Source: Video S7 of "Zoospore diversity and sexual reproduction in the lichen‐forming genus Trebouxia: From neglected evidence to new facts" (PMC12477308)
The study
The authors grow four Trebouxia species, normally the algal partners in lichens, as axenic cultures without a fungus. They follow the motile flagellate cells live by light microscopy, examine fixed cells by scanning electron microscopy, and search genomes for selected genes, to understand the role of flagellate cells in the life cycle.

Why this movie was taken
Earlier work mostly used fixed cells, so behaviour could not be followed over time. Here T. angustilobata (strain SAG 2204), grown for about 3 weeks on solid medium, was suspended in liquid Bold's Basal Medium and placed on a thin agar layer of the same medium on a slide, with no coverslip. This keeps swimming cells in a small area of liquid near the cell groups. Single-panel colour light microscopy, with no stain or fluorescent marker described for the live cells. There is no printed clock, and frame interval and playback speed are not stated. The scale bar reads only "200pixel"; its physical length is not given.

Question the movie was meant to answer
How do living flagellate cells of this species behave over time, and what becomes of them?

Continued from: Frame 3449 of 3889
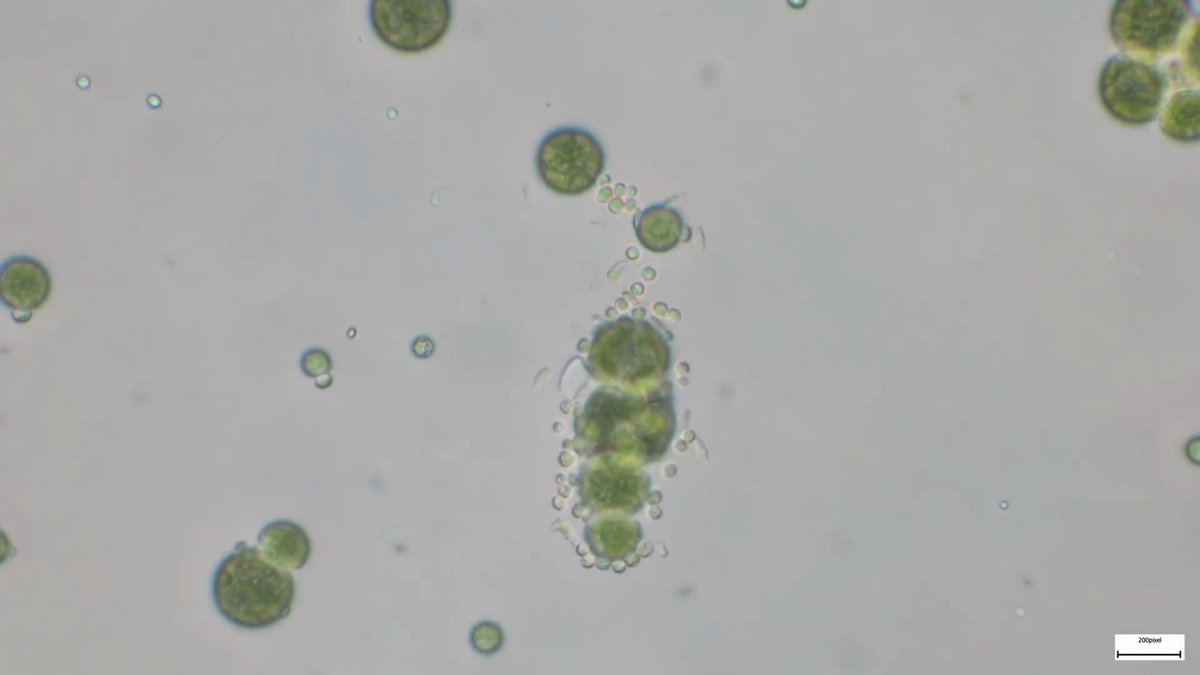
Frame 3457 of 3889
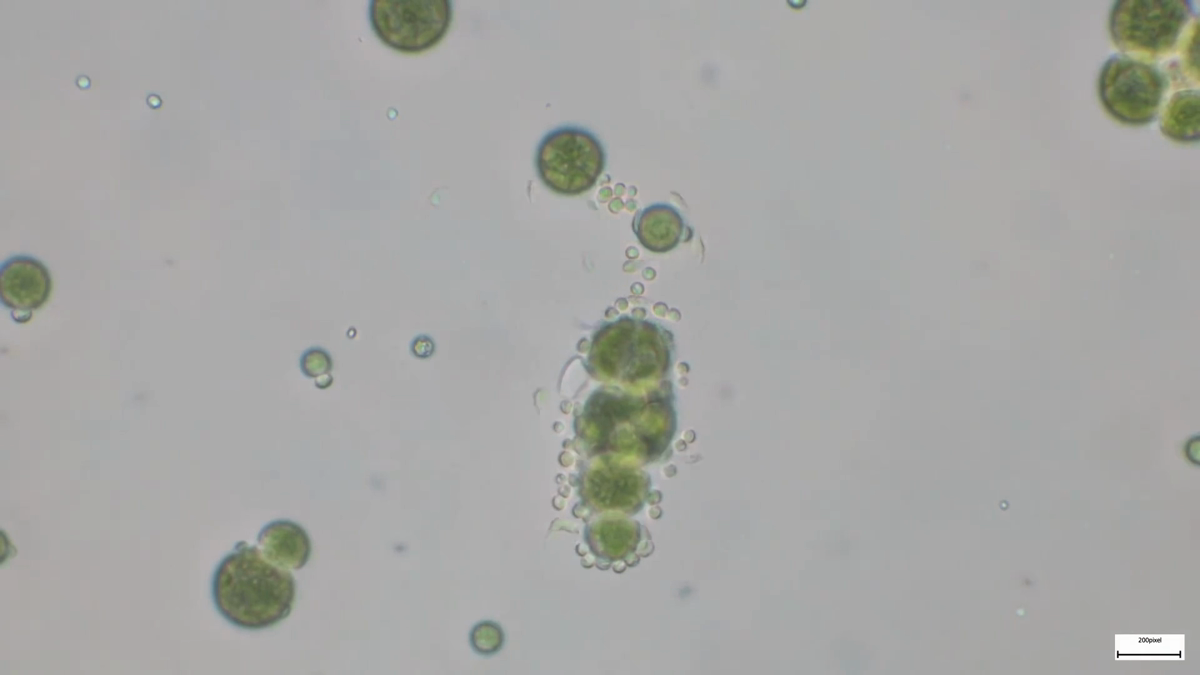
The flagellates are turning as well as travelling, and this short interval lets a few be matched tentatively. Beyond the empty wall, one swimmer moves about a body length along the partitioned cell's flank and swings nearly parallel to it. Neighbours turn differently over so few frames, which fits each cell steering with its own flagella rather than a shared current.

Beside the lowest cell, the V-shaped double body pivots around its bend while barely advancing. Both arms change direction together and stay joined. The faint thread at its outer end is the pale, tapered tip of one arm; a flagellum may continue from it, but none is resolved. If two gametes are joined rear to rear, their flagella would pull in opposing directions, which would explain why the pair turns on the spot while single swimmers travel.

On the lowest cell's other side, a free body disappears and a curved outline now lies against that cell, next to the rounded cell. It probably swam in, and the rounded cell does not respond. In the gap, a slender body lies between chain cells without displacing them. No release is visible.

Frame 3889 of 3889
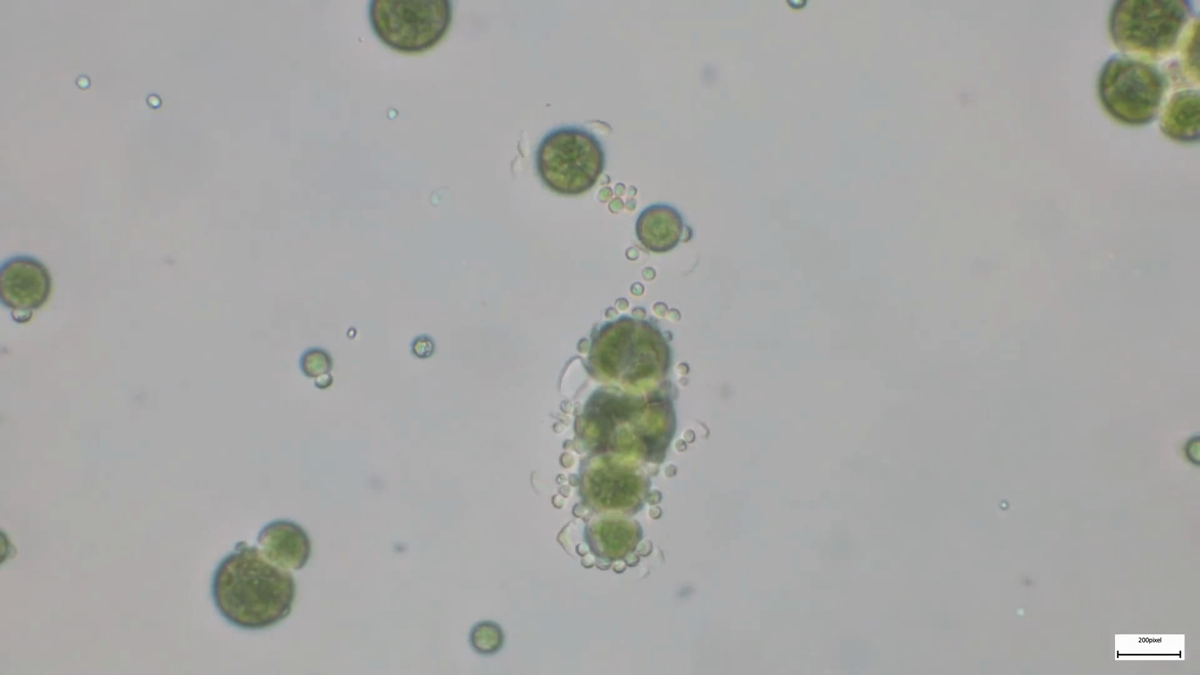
Most flagellates are still swimming when the recording ends, but a few have taken other courses. Beside the lowest stack cell, the V-shaped double body is still in one piece, its two pale arms meeting at a pigmented bend. It has flexed from a wide V to a tight hook and back without separating, so it is one joined body, most probably a gamete pair; the arms have not merged, so fusion is not seen to finish. On that cell's other side, the rounded cell keeps its circular outline and place to the end. The cell that settled beside the third stack cell also remains in its row.

The free swimmers gather below the smaller single cell, thin out, cross the open liquid between the larger cell and the stack, then reappear between the two single cells. They finish mainly around the larger cell and the lower stack, never reaching the distant cells. That supports a confining liquid film over attachment, though attraction remains possible.

The slender body among the chain cells has left, and the chain and six-cell cluster are unchanged. A curved body touching the resting cells beside the partitioned cell is ambiguous, and the partitioned cell stays closed. The swimmers' origin therefore stays open.

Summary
*Trebouxia angustilobata* pairs a resting life with a motile one. Large walled cells, each largely filled by a lobed chloroplast, stay in place while slender, pale flagellates swim around them. Swimmers occupy the whole group, both single cells included, from frame 1, and their outer limit stays the same throughout: a zone hugging the group, at most about half a large-cell width beyond the stack. They reach none of the distant cells, as expected of a confining liquid film, and their number shows no lasting decline. Individuals turn independently, which fits self-propulsion, although flagella are not clearly resolved. Three bodies depart from this pattern. An oval flagellate wanders beside the lower stack, stops among the third cell's resting cells by about frame 561, rounds and stays. A two-pronged body at the lowest cell loses its prongs by about frame 2234 and is circular by about frame 3305. A V-shaped double body, seen from about frame 743 and followed unbroken from about frame 2899, is still joined at frame 3889. The six-cell cluster, the chain and the empty wall do not change, and the partitioned cell stays closed. Elapsed time is unknown.

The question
The movie answers much of it. Most flagellates swim throughout, turn, pause and resume, and touch large and small cells without staying. A few change state: one settles and rounds up, one forked body rounds into a cell slightly larger than its resting neighbours, and one pair-like body moves and pivots as a unit. The last two fit gametes joined at their rear ends, at an early and a late stage; gamete fusion has been observed live in Trebouxia with this method (PMC12835649), and companion recordings of this species are described as posterior-end fusion. The movie does not show the first contact of a pair, a merging of flagella or nuclei, wall formation, or release of swimmers. Sexual fusion is therefore the probable reading, not a proven one, and the flagellate that settled could still be a zoospore.

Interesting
1. The forked body shortens from about two resting-cell diameters to little more than one while its two pale tips draw together (frames 1–3305). I am confident that one body rounds up, and fairly confident that it began as two cells. Staining nuclei and flagella, or measuring DNA content of the round cell, would test whether it is a zygote.

2. The V-shaped body is nearly twice a swimmer's length, with pale ends and pigment at the bend, and it turns on the spot instead of travelling (frames 2899–3889). Opposed flagella would explain this. It may be the same body as the one at frames 743–1121, 1401–2290 and 2668–2738, but it was hidden between these views. High-speed imaging of both tips, and following it until the arms merge, would test it.

3. Settlement can be reversed before it is final: the oval flagellate stopped, left, and only later stayed (frames 211–561), and other round-looking visitors left. Cells may test surfaces before committing. The other resting cells could be autospores or earlier settlers; wall staining and recording from release onward would distinguish them.

